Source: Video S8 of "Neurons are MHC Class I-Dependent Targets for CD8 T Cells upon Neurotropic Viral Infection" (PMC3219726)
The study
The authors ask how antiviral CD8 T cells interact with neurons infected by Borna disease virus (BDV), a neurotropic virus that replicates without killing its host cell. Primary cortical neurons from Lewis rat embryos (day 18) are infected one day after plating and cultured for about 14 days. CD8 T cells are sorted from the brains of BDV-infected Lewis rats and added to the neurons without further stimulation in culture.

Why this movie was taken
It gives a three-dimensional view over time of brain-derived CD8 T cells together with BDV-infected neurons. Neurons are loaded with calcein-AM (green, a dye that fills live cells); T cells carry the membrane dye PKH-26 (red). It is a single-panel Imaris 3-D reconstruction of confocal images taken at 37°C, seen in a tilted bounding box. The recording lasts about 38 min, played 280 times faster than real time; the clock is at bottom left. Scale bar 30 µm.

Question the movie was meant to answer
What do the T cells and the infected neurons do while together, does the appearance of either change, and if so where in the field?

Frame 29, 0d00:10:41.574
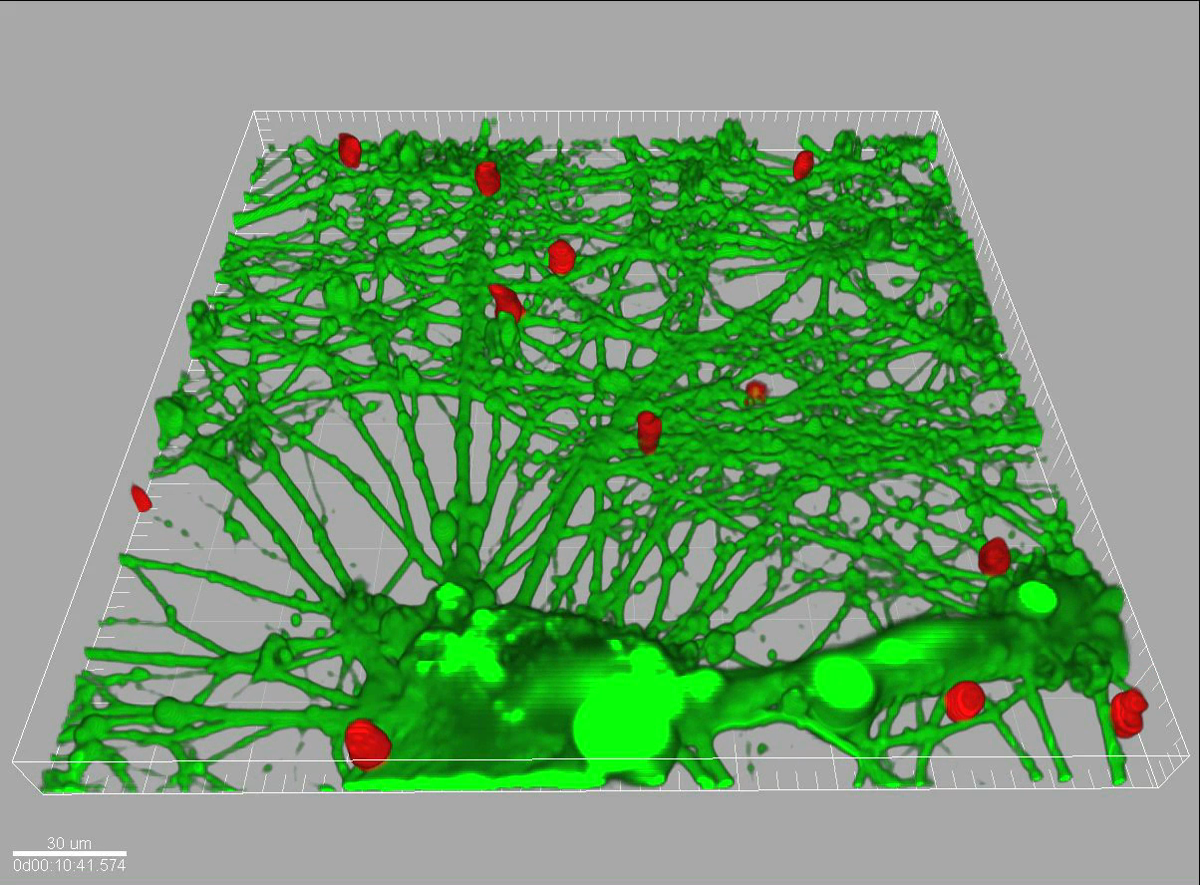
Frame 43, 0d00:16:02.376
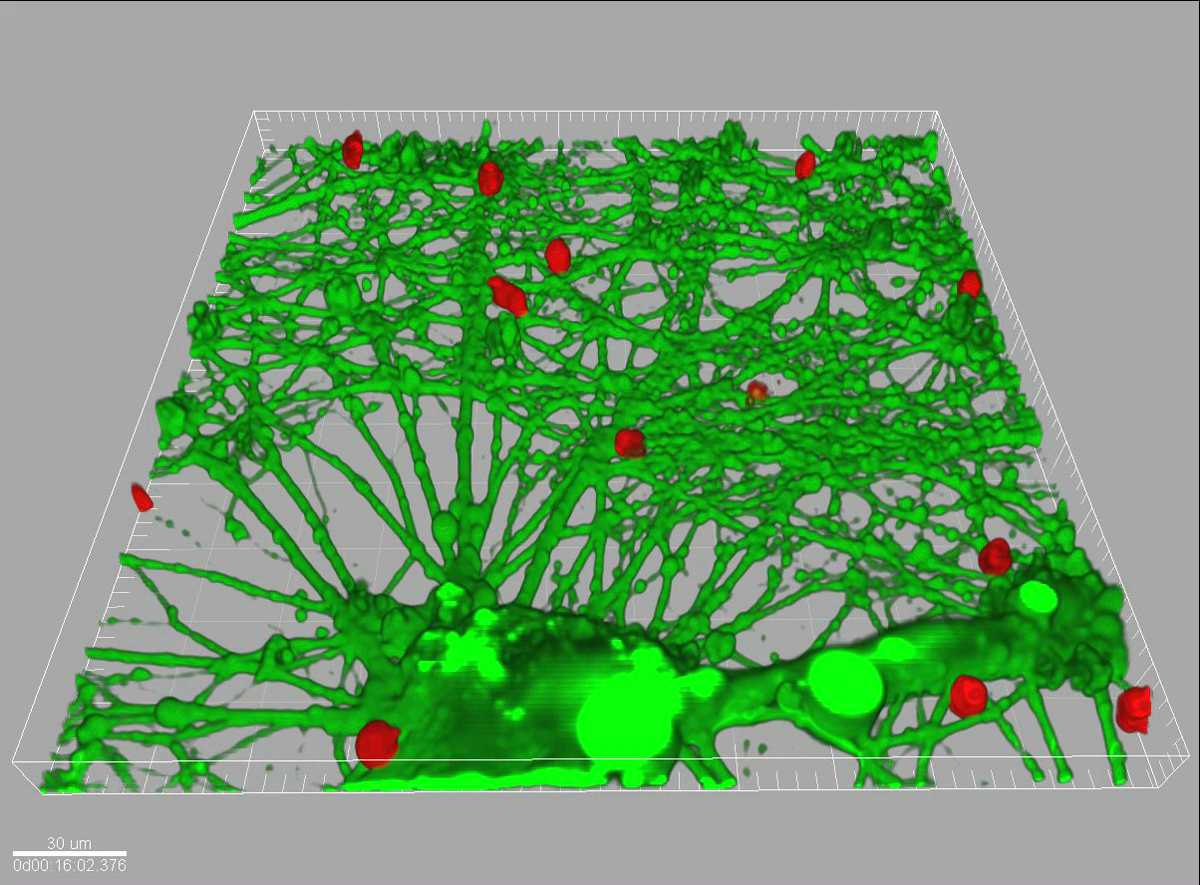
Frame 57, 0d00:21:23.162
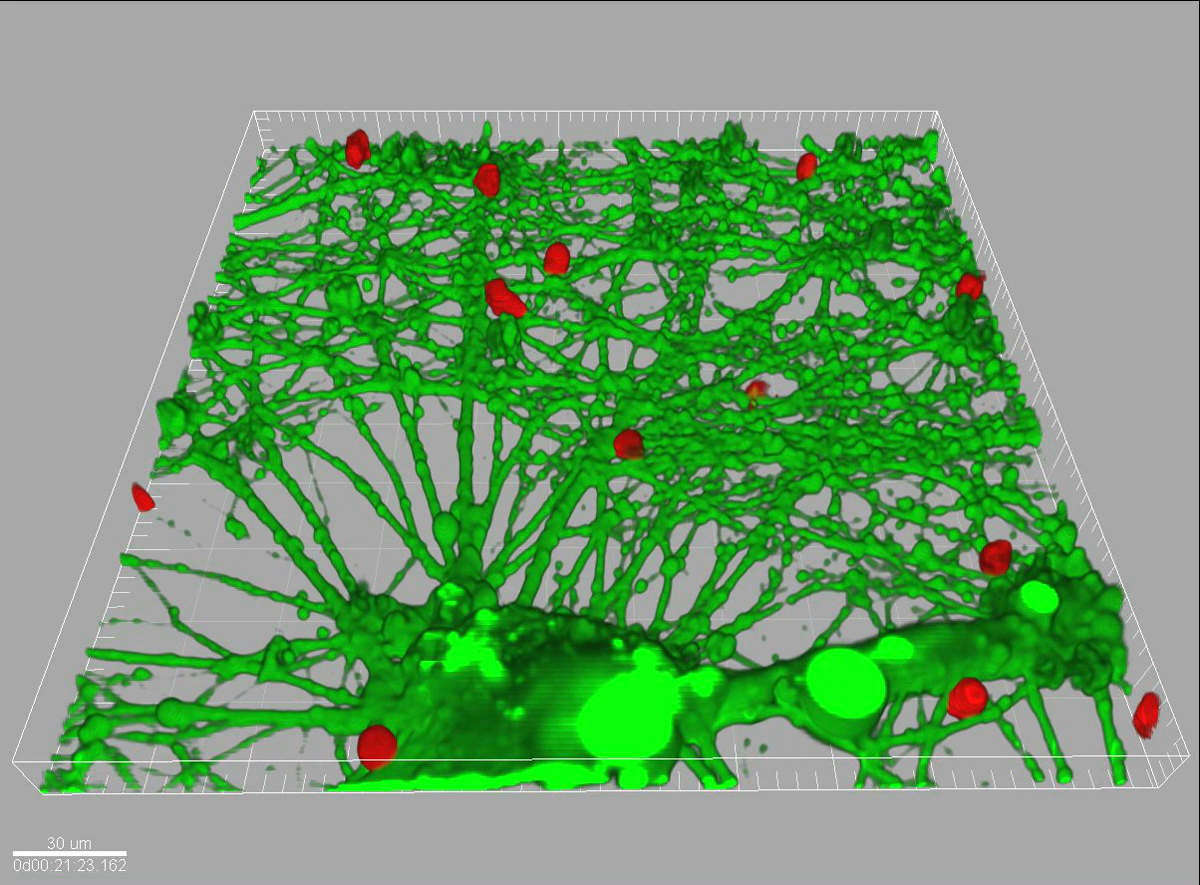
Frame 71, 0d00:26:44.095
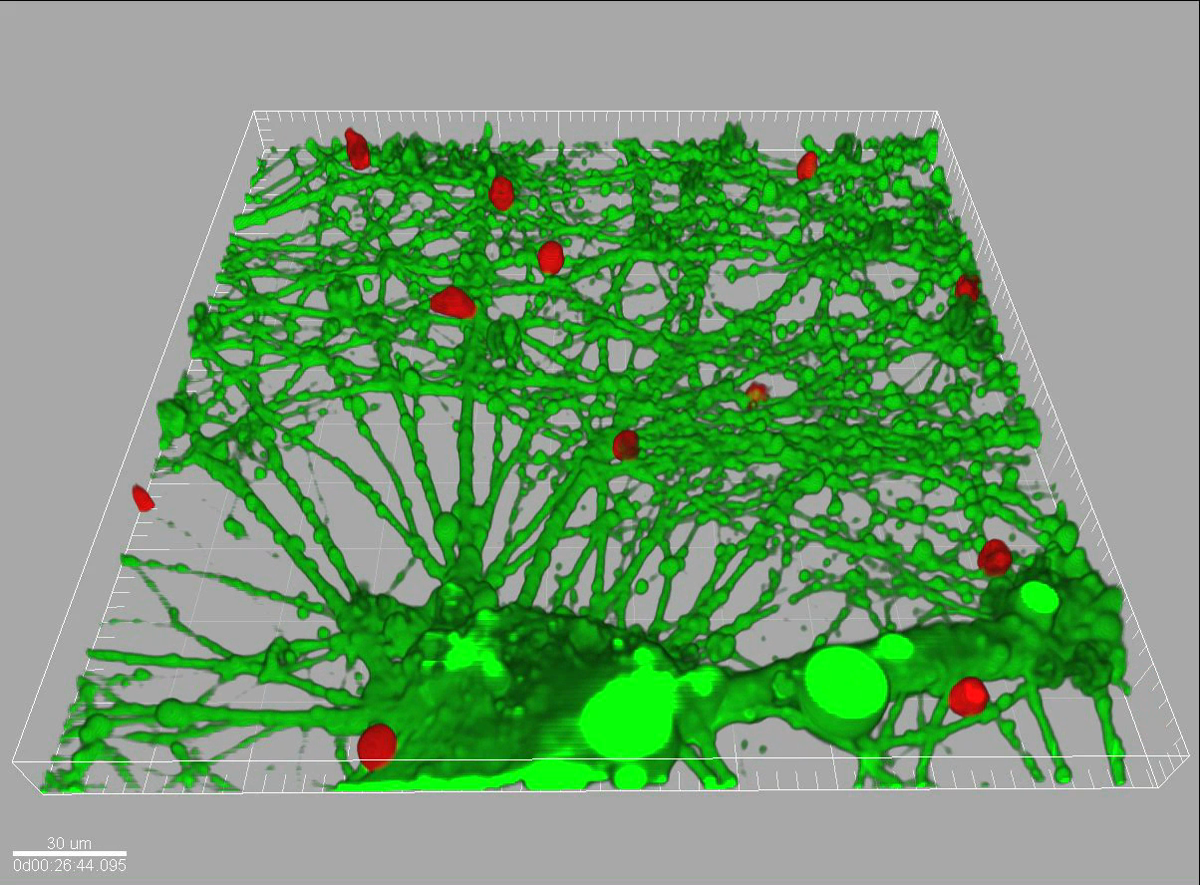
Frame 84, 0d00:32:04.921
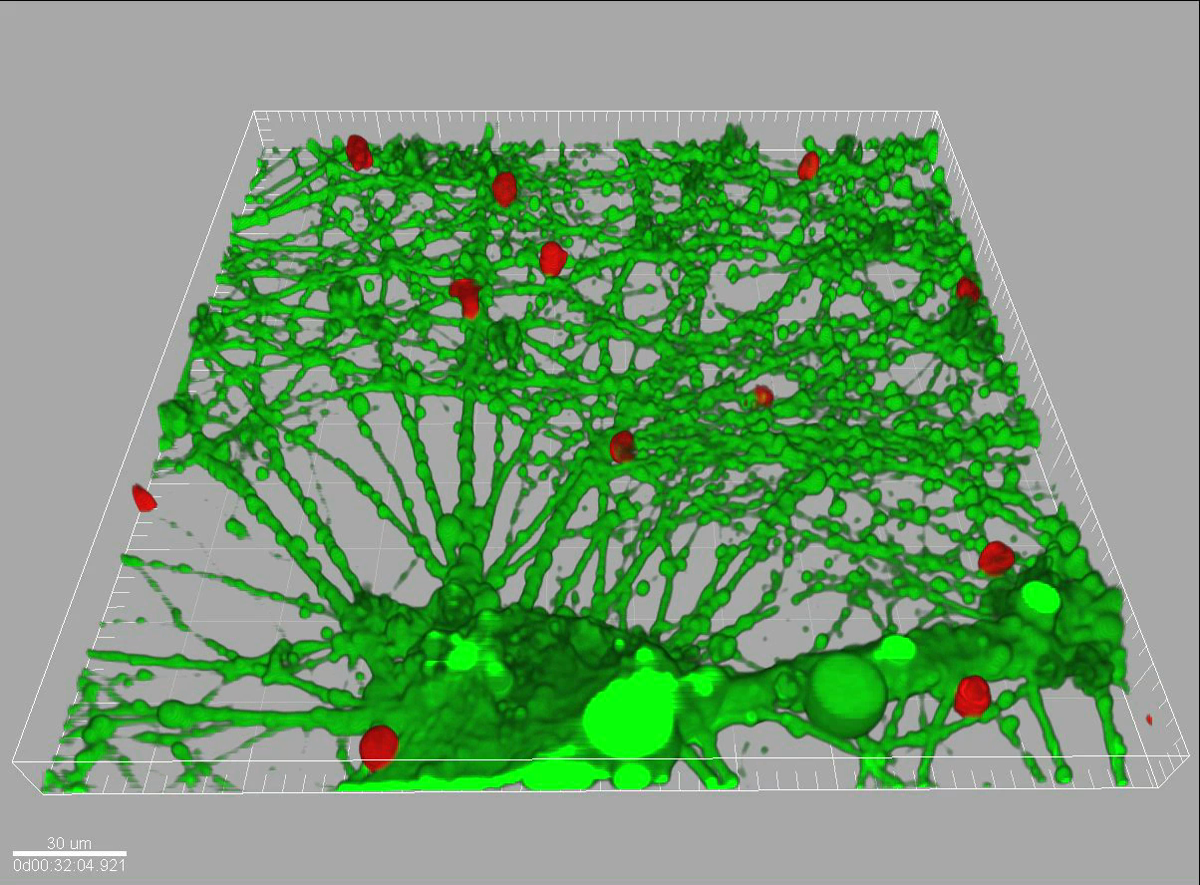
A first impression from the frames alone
One neuron or bleb swells, plateaus for many minutes, then loses calcein without visible T-cell contact. Seen: a calcein-bright dome rises from about 6.5 min and widens to about 15 µm by 16 min. It grows only slightly more until about 27 min, then dims from about 31 min to near the background of the cable by 37 min. Neighbouring bright bodies keep their dye. No PKH-26-labelled cell touches it, and more than 10 µm separates it from the nearest one. Established: calcein escapes when the plasma membrane becomes permeable, and pore formation or ionic overload causes swelling first. Inference: this resembles delayed lytic death (pore-mediated, excitotoxic or necrotic) at a distance from the visible T cells. The long plateau suggests that volume regulation held for a while and then failed. BDV alone does not normally kill neurons, which makes the event notable, but it is a single cell.

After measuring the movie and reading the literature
One giant bleb swells, holds, then loses dye
In one culture of virus-infected neurons with T cells, one sphere about 15-20 µm wide ballooned from a bundle of cells, held its size for about 15 minutes and then lost its dye within minutes with no visible T cell touching it; a few much smaller blebs in a second infected culture also swelled and faded, so it looks like an outsized leaky bleb rather than proof of a dying neuron.

What is untested comes first: no movie carries a death dye, none shows infected neurons without T cells, and no blocker was used on this event. Cause and mechanism are open, and the main claim rests on one sphere.

That sphere is real. Nothing bulges from the cable for six minutes; a bright patch appears at frames 18-19. Its cut face widens from 41 to 74 pixels between 8 and 16 min and reaches 82 by 27 min. Its centre then falls from saturation at 31 min to 78 grey levels at 38 min. Of 11 bright faces in frame 73 it is the only one to empty.

Drift alone does not explain this. A dark ghost of nearly the same diameter remains, and the uncut flank dims from 172 to 68 while adjacent cable stays at 141-144. Other faces do shrink slowly, and saturation hides any loss before 31 min. The nearest visible T cell is 13-17 µm away in projection; thin projections could be missed.

The paper's other infected close-up, S7, shows what kind of event this may be. Its largest bleb grows fast and then levels off, but keeps its dye. Two small ones do not: one fades from 247 to 147 at constant width, and one swells, dims and disappears between two frames while the field mean is unchanged. In uninfected S6, 0 of 23 rising objects later faded, against 3 of 19 in S7. These are small numbers in single planes, where a bleb can leave focus, and the rise count itself does not distinguish the cultures.

I therefore read the S8 sphere as an outsized bleb, or a soma swelling like one, whose membrane became leaky. Against this, it is several times wider than any S7 bleb, starts earlier than most beading, and fades over minutes where one S7 bleb vanished at once. The first reader's lytic death of a neuron remains possible, but the cable does not dim and no emptying neurite is seen. 'Volume regulation failed' is a guess.

The source paper, the nearest work opened, already reports beading on neurites and somas away from T cells and interprets it as altered permeability. Its Figs 3, 4, 5, 6 and S3 do not follow any bleb to emptying. Swelling and rupture under NMDA and collateral neuronal death by T-cell glutamate are published. What is left is the full course of one giant bleb: a new example of a known kind. Propidium iodide and an infected culture without T cells would be the next tests.

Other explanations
1. Lytic death of a whole neuron (excitotoxic or pore-mediated): about 20-25%, overlapping the main explanation because a dying soma can bleb. For: soma-sized, near-complete loss. Against: adjacent cable does not dim, no emptying neurite seen, small S7 blebs also fade without loss of their neurite. No propidium iodide.
2. Movement out of the volume or focus drift: about 5%. Against: outline preserved, face and flank dim together, neighbours steady. For: other faces shrink slowly.
3. Bleaching, saturation or rendering artefact: about 3%. Onset is abrupt and local (1 of 11 faces). Saturation still hides the true start.
4. Unseen T-cell contact: not excluded. A T cell sits 13-17 µm away in projection, and the thin projections the paper describes could be missed by this rendering.
5. Non-neuronal or unrelated dying cell: about 15% that the cause is not T cells or virus; no movie shows infected neurons without T cells.

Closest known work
PMC3219726 (source, opened) is nearest: reports distant beading on neurites and somas and early permeability change. Left as new: one giant bleb's full course and its emptying, plus two small S7 blebs that fade.
PMC3758302 (opened, passages): cortical neuron somata swell within minutes of NMDA; some recover, others stay enlarged or rupture. Same: swelling then rupture. Differs: agonist, no T cells or virus, no single-bleb dye trace in passages read.
PMC3853237 (opened, passages): CD8 T-cell glutamate causes collateral neuronal death, caspase-3 at 6 h in slices. Same: damage to neurons not themselves recognised. Differs: hours, apoptosis marker, no swelling movie.
Seen in search only, not opened: PMC11816953 (NMDAR/TRPM4 dendritic blebbing), PMC9960285 (CD8 T cells with cortical neurons), PMC3513597 (oncosis: volume increase, blebbing, rupture).

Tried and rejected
Drift, bleaching and display scaling as full explanations: rejected. 
Loss detector: now positive-controlled; on S8 it finds this sphere from frames 46, 61 and 73 and nothing else. On S1, S2, S6 it finds 0; on S7 several, many of them early small processes lost as focus changed (mean green 74 to 55). 
My first draft said no S7 bleb lost dye; checks contradict that and it is withdrawn. 
Rise counter: 19 of 70 in S7 but also 23 of 98 in uninfected S6, so 'rising' alone does not separate infected from uninfected (S6 brightness and focus vary) and is not used as evidence of swelling. The 'new since frame 6' counter failed its positive control. S7 candidate C (311, 427) sits among bright neurites and may have moved; the object at (612, 683) was not inspected; neither is counted as a repeat. S7 global step at frame 141 (56.3 to 52.1) limits A after that frame. First sweep ran out of memory. Left-rim minima not used.

